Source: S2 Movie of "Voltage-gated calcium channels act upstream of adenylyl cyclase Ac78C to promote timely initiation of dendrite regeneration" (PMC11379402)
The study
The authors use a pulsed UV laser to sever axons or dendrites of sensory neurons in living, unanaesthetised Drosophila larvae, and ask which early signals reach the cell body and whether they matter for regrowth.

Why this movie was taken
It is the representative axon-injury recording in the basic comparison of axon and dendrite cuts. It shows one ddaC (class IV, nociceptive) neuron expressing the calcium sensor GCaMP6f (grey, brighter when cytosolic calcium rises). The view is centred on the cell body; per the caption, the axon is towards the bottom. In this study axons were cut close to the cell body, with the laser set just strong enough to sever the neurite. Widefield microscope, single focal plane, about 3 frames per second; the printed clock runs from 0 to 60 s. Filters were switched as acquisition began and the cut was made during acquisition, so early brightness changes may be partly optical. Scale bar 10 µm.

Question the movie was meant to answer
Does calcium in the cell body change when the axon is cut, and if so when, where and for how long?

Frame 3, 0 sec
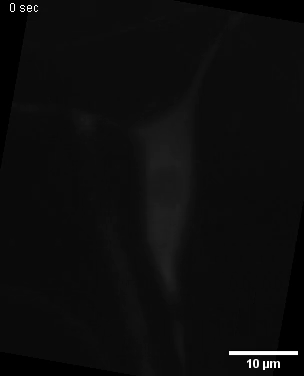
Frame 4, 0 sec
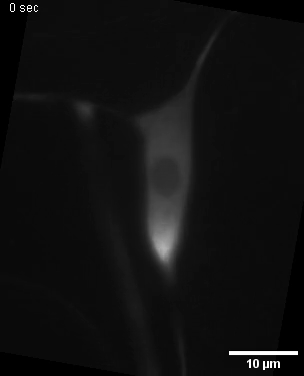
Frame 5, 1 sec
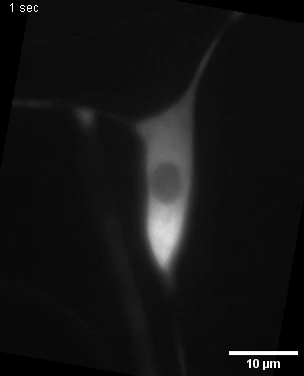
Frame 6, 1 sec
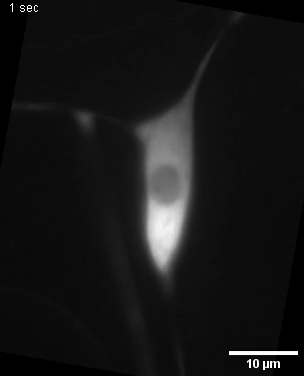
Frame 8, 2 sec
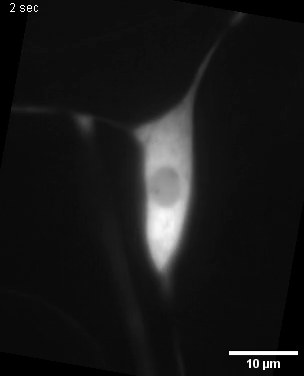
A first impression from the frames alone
Dendrites fill with calcium before the upper soma that separates them from the wound. Seen: the dendrites and the branch beside the soma are already bright in frame 4, while the upper soma is still dim. The upper soma then rises evenly over the next four frames, and the dendrites gain little more. Established: thin processes have much membrane per volume, so channel entry raises their calcium fastest, and buffered diffusion from a distant cut would reach the dendrites last. Inference: the injury is broadcast electrically across the arbor within a few hundred milliseconds, separately from a local chemical flood at the axonal end. The branched dendrites of a nociceptor would then be told of an axon cut almost as early as the soma.

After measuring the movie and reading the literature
Dendrites light up before the cell body
In the one fly pain-sensing neuron measured after an axon cut, calcium in the dendrites on the far side of the cell reached two thirds or more of its early plateau within a frame or two (about 0.3-0.7 s) of the first change, while the cell body between them and the wound was only about a fifth of the way up.

What the data cannot show comes first. There is no voltage recording, no red fill, and no axon-cut movie with channels knocked down. The source's channel RNAi significantly lowers the somatic peak after dendrite cuts, not after axon cuts. The cause is therefore inferred; the order of filling is seen.

A cut axon might be expected to inform the cell by distance: wound, soma, then dendrites. In this neuron, 3 of 3 trackable dendritic segments had made 17-44% of their rise at frame 3, when every soma slice, including the axonal pole, was within about 5% of baseline. One frame later they were at 66-98%. The axonal pole was flooding, yet the upper soma between had reached only 18-24%. A fourth, outer segment moved off its line and gave contrary values. The left and right dendrites still gained about 30% after frame 4, more than the first reader thought.

The cell shifts and sharpens in these frames. I therefore integrated signal across each process. Blurring lowers that integral, and the left dendrite is less focused at frame 4 than later, so defocus would understate its lead.

Both other GCaMP movies agree, one dendrite each, though both are dendrite cuts. An uncut dendrite reached 0.59 of its plateau when the far soma was at 0.11, and 0.54 against 0.20 in a Ca-alpha1D RNAi cell. In the first, the dendrite then dipped and rose slowly with the soma. In the second the signal was small. By eye, 2 of 2 axon-cut cells in S1 Fig B show bright dendrites beside a dim soma at 0.33 s.

The likeliest cause is depolarisation of the whole cell, with thin processes filling faster because they have more membrane per volume. Heated ddaC neurons behave alike: dendrites rise together, the soma follows more slowly. ER release is unlikely. Against a specific Ca-alpha1D role stand the unreduced axon-cut peaks and the small lead that survives in the knockdown cell. It has also been argued that axonal signals do not invade these dendrites. Sensor nonlinearity may enlarge the lead, and direct light excitation of dendrites is not excluded, because sham controls plot only somata.

The source mentions an accompanying dendritic rise and a slight early global increase, and displays the order in S1 Fig, but does not state or plot it in what I read. What is left as new is a number attached to an unremarked detail of a known kind of response. Fast voltage and ratiometric calcium imaging of axon cuts, with and without channel block, would test the mechanism.

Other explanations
1. Focus or movement as the whole cause: about 5%. For: shift and sharpening at frames 1-4, one untrackable segment. Against: blur control and repeats.

2. Sensor nonlinearity, or earlier saturation in dendrites, exaggerating the lead: about 10% as the main cause. For: early dendritic plateau, no calibration. Against: soma is below the sensor ceiling; dendrites rise at frame 3 with the soma near baseline. Dendritic saturation was not tested.

3. Direct UV or blue-light excitation, or signals from damaged neighbouring tissue: about 10%. For: light-sensitive nociceptors; near-miss 405 nm light raises axonal calcium. Against: soft sham cuts leave the soma silent, no-cut somata stay flat, near-miss responses are largely axonal. The source's sham and no-cut controls do not plot dendrites, so this is not closed.

4. Non-voltage-gated entry through the whole membrane (for example mechanically opened channels): about 8%. For: axon-cut peaks are not significantly reduced by channel RNAi and the cell shifts at the cut. Against: explains the severed and intact processes no better. Untested.

5. Calcium diffusion from the wound filling the dendrites: about 2%, excluded by the order.

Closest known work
Nearest: PMC4786431 (opened; 28, 35). In ddaC, heating gives L-type-dependent calcium rises simultaneous in proximal and distal dendrites, with a slower somatic signal. Same cell and same dendrite/soma difference; stimulus is heat, not a cut.

PMC8390926 (opened; 26, 34). Laser contact on class IV cells: dendrites on opposite sides rise within 100 ms of each other, reduced by Ca-alpha1D RNAi. No axon cut; argues that dendrites are not electrically excitable.

PMC3264548 (opened; 27). Dendrite cut in class IV: rise spreads from the injury to the cell body; only somata quantified.

PMC10576831 (opened; 36). Axotomy gives L-type-dependent transients through soma and processes at 24 h, not in the first second.

Left as new: only the statement, with numbers, that intact dendrites lead the soma in the first second after an axon cut. No opened paper states it; the source's S1 Fig already displays it.

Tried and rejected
Peak brightness in small boxes was replaced by width-integrated profiles because the cell moves and refocuses. The outermost right dendrite segment gave unusable values and is reported as contrary or untrackable. Fixed-box means in S3 movie were swamped by falling background; a local integral was then used and showed a small lead, which replaces my earlier 'ambiguous'. The upper-left node in S1 movie may lie on the cut dendrite and was not counted. My earlier use of the channel RNAi as support for this axon cut is withdrawn after Fig 2.

